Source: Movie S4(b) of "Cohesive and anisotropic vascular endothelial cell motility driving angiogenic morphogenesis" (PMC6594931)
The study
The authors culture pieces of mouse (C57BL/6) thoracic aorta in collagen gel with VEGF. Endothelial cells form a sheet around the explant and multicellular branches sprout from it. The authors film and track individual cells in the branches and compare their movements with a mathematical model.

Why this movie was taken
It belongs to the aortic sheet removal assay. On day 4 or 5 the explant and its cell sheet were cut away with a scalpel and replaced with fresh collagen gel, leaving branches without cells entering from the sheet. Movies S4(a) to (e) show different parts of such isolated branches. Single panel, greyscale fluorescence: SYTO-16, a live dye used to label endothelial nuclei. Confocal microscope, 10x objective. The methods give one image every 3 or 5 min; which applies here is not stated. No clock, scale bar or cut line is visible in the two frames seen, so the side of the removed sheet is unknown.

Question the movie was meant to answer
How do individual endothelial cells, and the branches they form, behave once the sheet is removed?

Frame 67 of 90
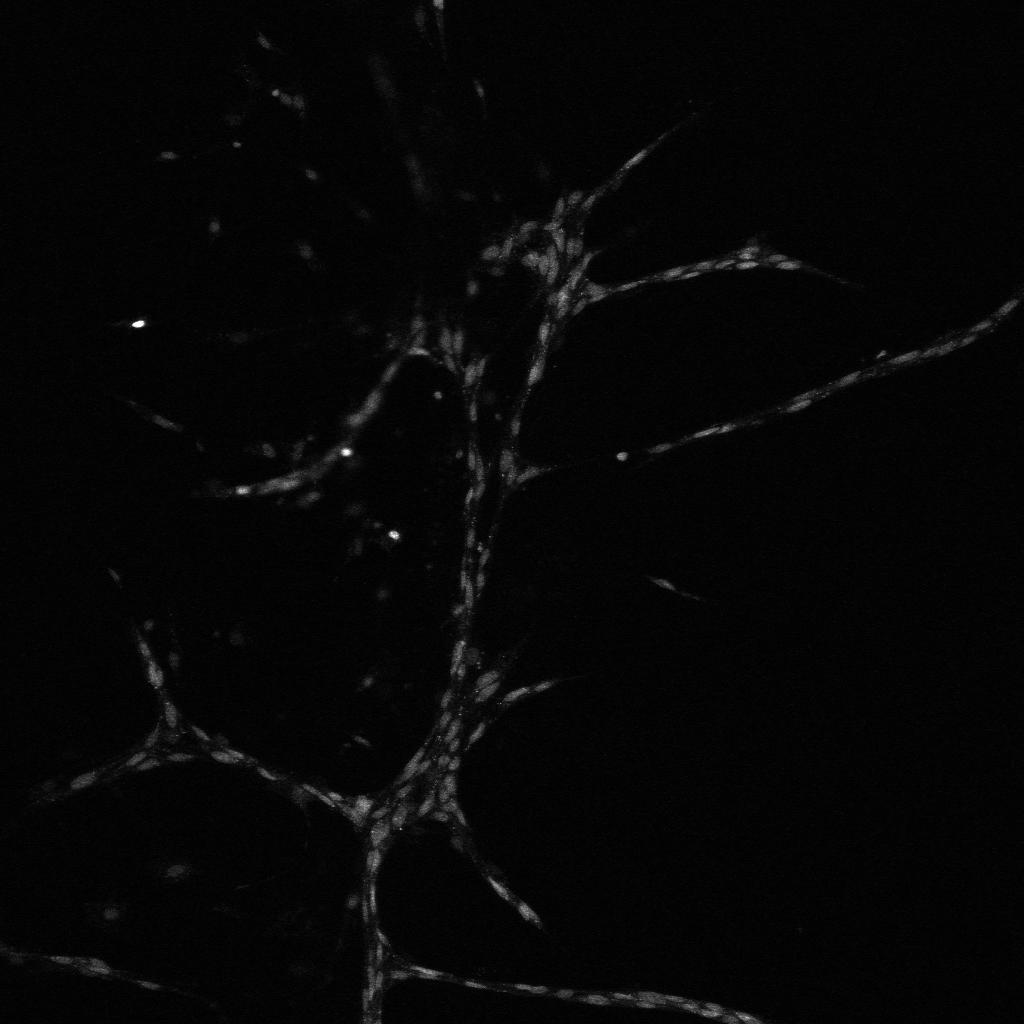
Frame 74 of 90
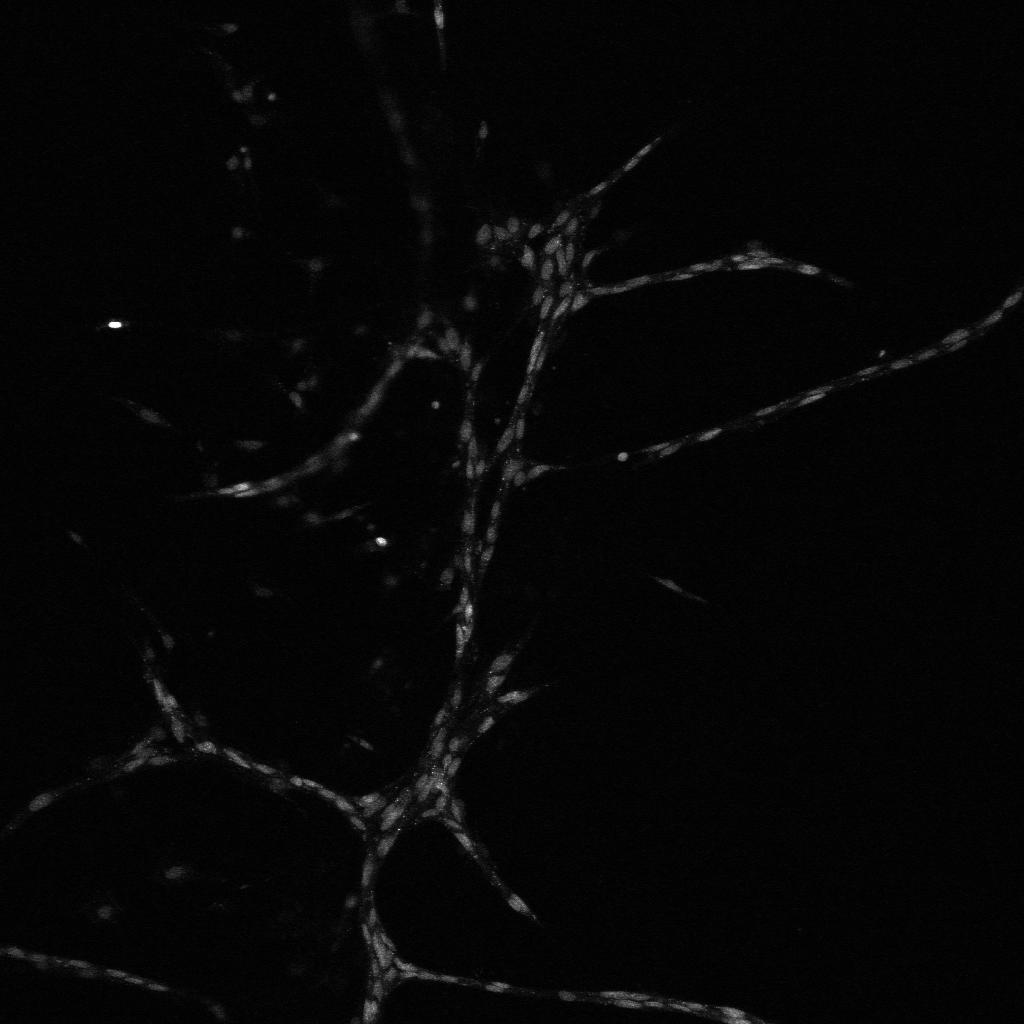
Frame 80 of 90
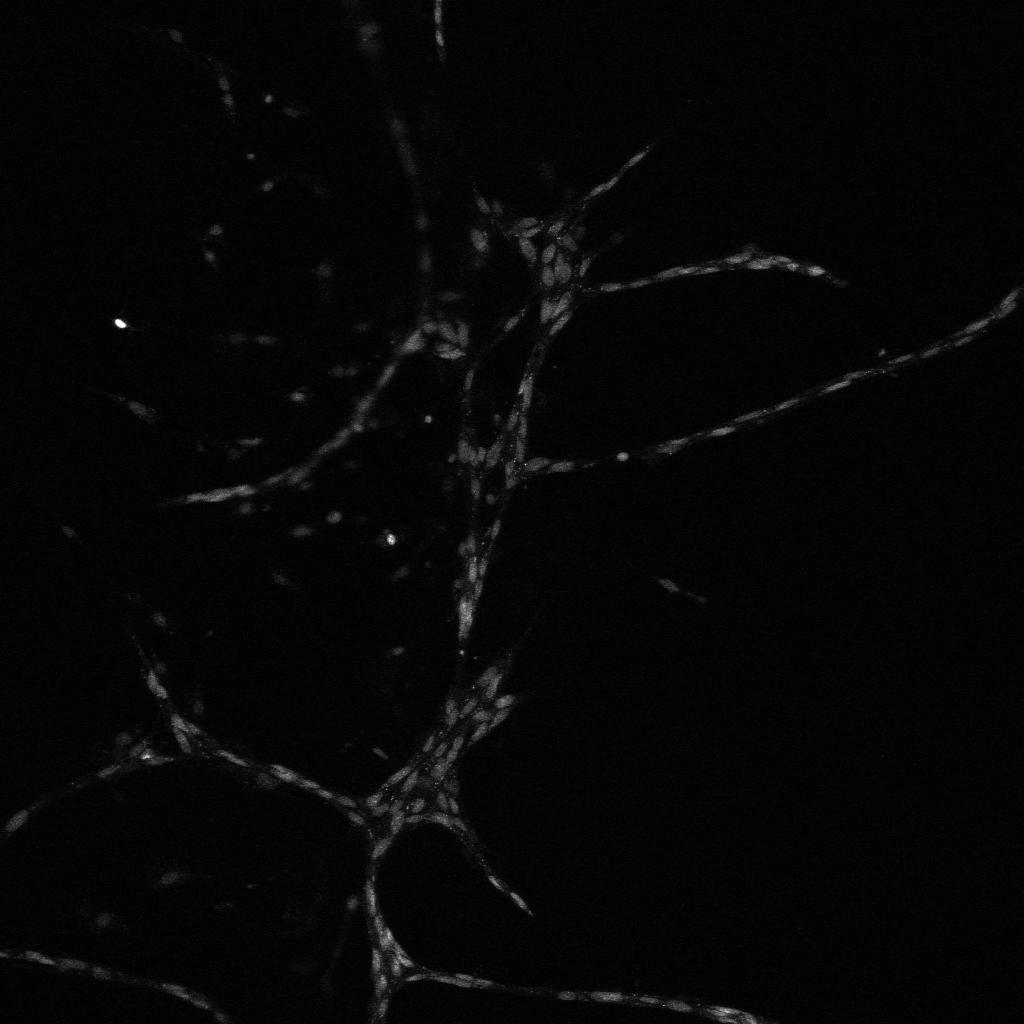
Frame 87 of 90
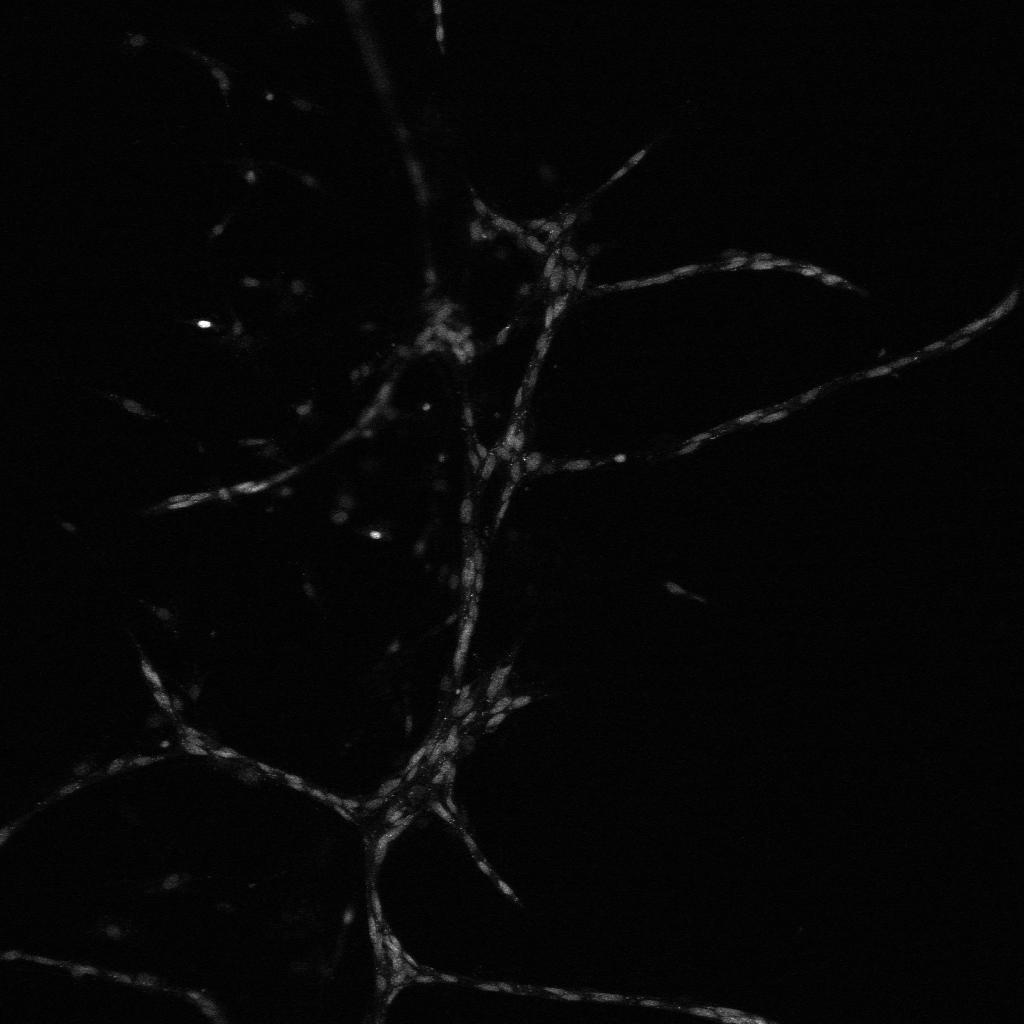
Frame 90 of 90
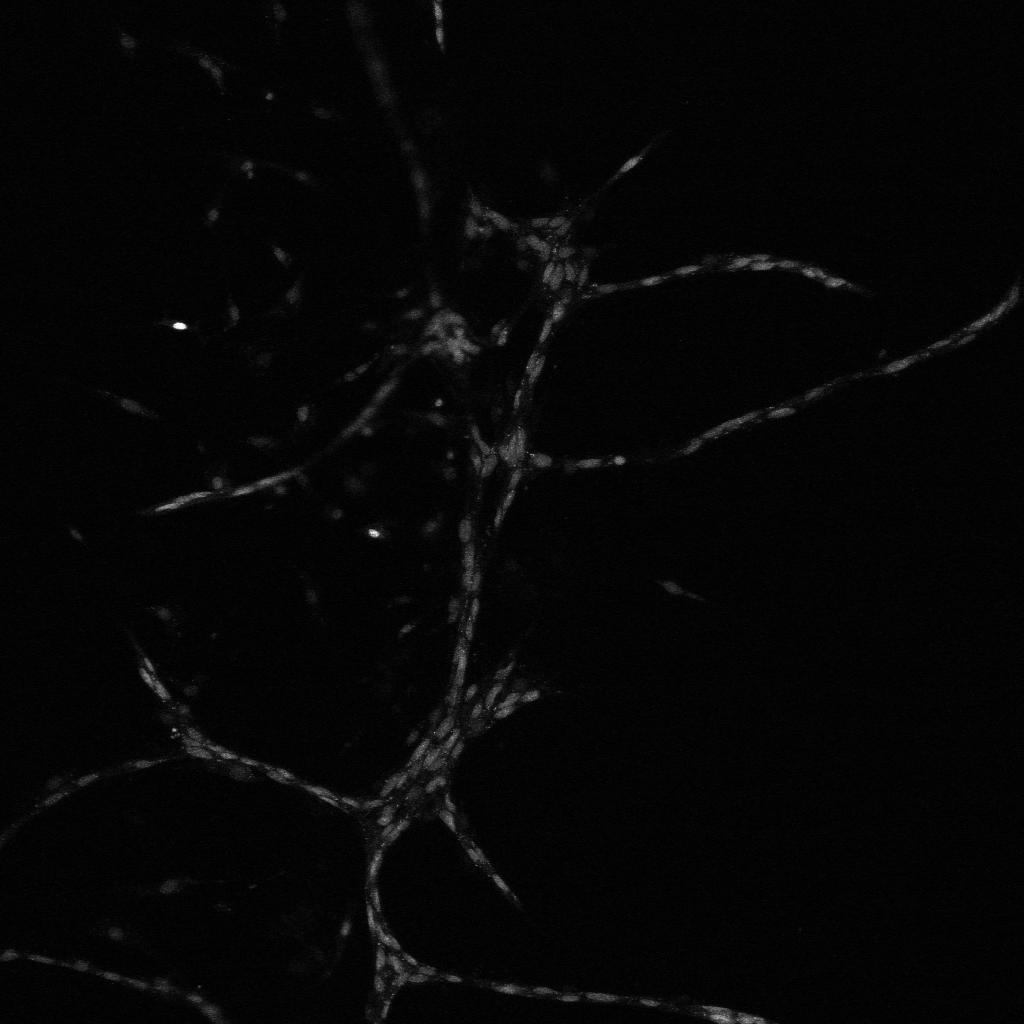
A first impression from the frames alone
A nearly nucleus-free trunk segment is refilled along the same line, with a small bright speck travelling ahead of the leading nucleus. Nuclei draw apart in the trunk's middle by 77-80, leaving a tapered end above and a dense group below. The upper end then extends down the same line and the files rejoin by 87-90. From about 77 to 87 a tiny labelled speck lies in the gap below the last nucleus and appears to descend with it. It may ride inside a thin leading process, so the gap could be a continuous cell extension and not a true break. That the speck is a single object, and that it is inside a cell, are inferences. It could be shed debris carried along. If bare links persist as guides, gaps in nuclear images do not equal broken branches.

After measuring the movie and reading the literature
Vessel cells refill a thin, nucleus-free bridge
In isolated mouse vessel sprouts, one trunk segment that lost its nuclei kept a faint stained line and was then refilled along it, with a single bright grain moving ahead of the returning nucleus for the second half of its path; what the line and grain are was not tested.

What cannot be tested comes first. The movie has only a nucleic-acid dye, so whether the bridge is cell or matrix, whether the speck is inside a cell, and whether the bridge guides cells stay open.

When the parent sheet is cut away, endothelial cells in the remaining branches shuttle back and forth. Here the shuttling empties one stretch of trunk of nuclei and fills it again. The first reader saw this correctly: the stretch is widest at frames 80-81 and closed by 90 (pictures), with drift under one pixel per frame.

The stretch is not dark. The trunk line stays at 9-12 grey levels against 4 beside it in 8 of 8 measured frames. Empty gel gives almost no excess, a visible cell process about the same. A second profile, spoiled by neighbouring nuclei, fell to zero at frame 82. A thin cellular strand is likely, not shown.

The speck is one object in 10 of 10 frames 79-88, travels about 54 px and leads the front by 13-22 px in 9 of 9 frames 80-88; a fainter neighbour hardly moves. But in frames 72-79 it went down while the front went up, and frame steps correlate weakly. 'Descends with the nucleus' therefore holds only for the second half, and ownership is unknown.

Moving specks are common: 33 of 97 tracks in S4(d) and 13 of 53 in S4(e), but 1 of 21 in S4(a) and 0 of 4 in S4(c). Two were checked by eye. In three movies pooled, signal is greater behind the speck in 28 of 42 and ahead in 14 (p=0.057). No leading rule is established, though centrosome and Golgi do lie ahead of endothelial nuclei (PMC5898915).

Of five gaps picked by eye, three refilled: this one, the right-branch root and a lower strand in S4(d). Two did not: an S4(d) strand that severed and a gap in S4(a). The link readings do not predict the outcome: the right-branch link dropped to about 1 grey level yet refilled, and the severed S4(d) strand had read 4.8-16. This speaks against the first reader's idea that bare links act as guides, without excluding it.

The paper reports reciprocating cells that keep contact, and Figs 2c and 4c show outlines continuing between nuclei. The picture of Supplementary Fig S3 was not seen. I judge this one undescribed event of an ordinary, known behaviour; the remaining novelty is small.

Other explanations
1. True break and chance meeting of two ends: 15%. The line stays above background in 8 of 8 measured frames, but the right-branch gap shows refilling with almost no measured link.
2. Empty matrix sleeve with dye residue: 10-15%; not testable here.
3. Extracellular debris pushed or carried: 25%. Two bystander specks barely move, but debris stuck to a moving cell would look the same.
4. Several unrelated particles: under 5% for 79-88 (steady brightness, no missing frame); about 25% that the frame 60-72 spot is another one.
5. Drift, focus, bleaching: excluded for the motion; a nucleus leaving focus is possible for single nuclei.
6. Front-placed polarity organelle: not supported. Signal behind exceeds signal ahead in 28 of 42 moving specks and is the reverse in 14 of 42; mean index 0.08, p=0.057. The index measures any nearby signal, not a proven same-cell nucleus.

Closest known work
PMC6594931 (source, opened): nearest. Same cells, reciprocating along a fixed line and keeping contact. Left as new: one emptied trunk segment with a measured faint link that refills, and one speck; both descriptive.
PMC5898915 (opened, passages): centrosome and Golgi lie ahead of the nucleus in 2D-migrating and 3D sprouting endothelial cells; an object ahead of a nucleus is ordinary in kind. Here the object is unidentified and 14 of 42 moving specks have more signal ahead than behind.
Not opened, search extract only: PMC6863948 (regrowth favours new sprouts over reuse of abandoned vessels), PMC3655287 (vascular islands in regression and regrowth), PMC4275597 (endothelial cells migrating backwards in a plexus). Matrix sleeves and guidance tunnels are recalled leads that checks did not return; absence of the finding from print is therefore not established.

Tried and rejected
Step correlation of speck and front: weak, so position r=0.997 is not used as proof of one cell. Lead-the-nucleus rule: 28 of 42, p=0.057, main movie alone mean index -0.02, p=0.94. Second link profile: background SD 5-16, fell to -0.9 at frame 82, dropped as contaminated but reported. Link readings: S4(a) gap -0.4 to 0.6 on a straight path that may miss a curved link; main right-branch root 6.7 falling to about 1; S4(d) upper strand 4.8-16 in frames 44-66 before severing. The S4(d) lower strand was judged by eye only. Gaps were chosen by eye, so 3 of 5 is not a rate. Only two of the tracked specks outside the main movie were checked by eye. The 42 specks come from three movies; S4(a) was searched and gave none, S4(c) was not in that survey. No micrometres or hours are given: interval and scale are unknown.

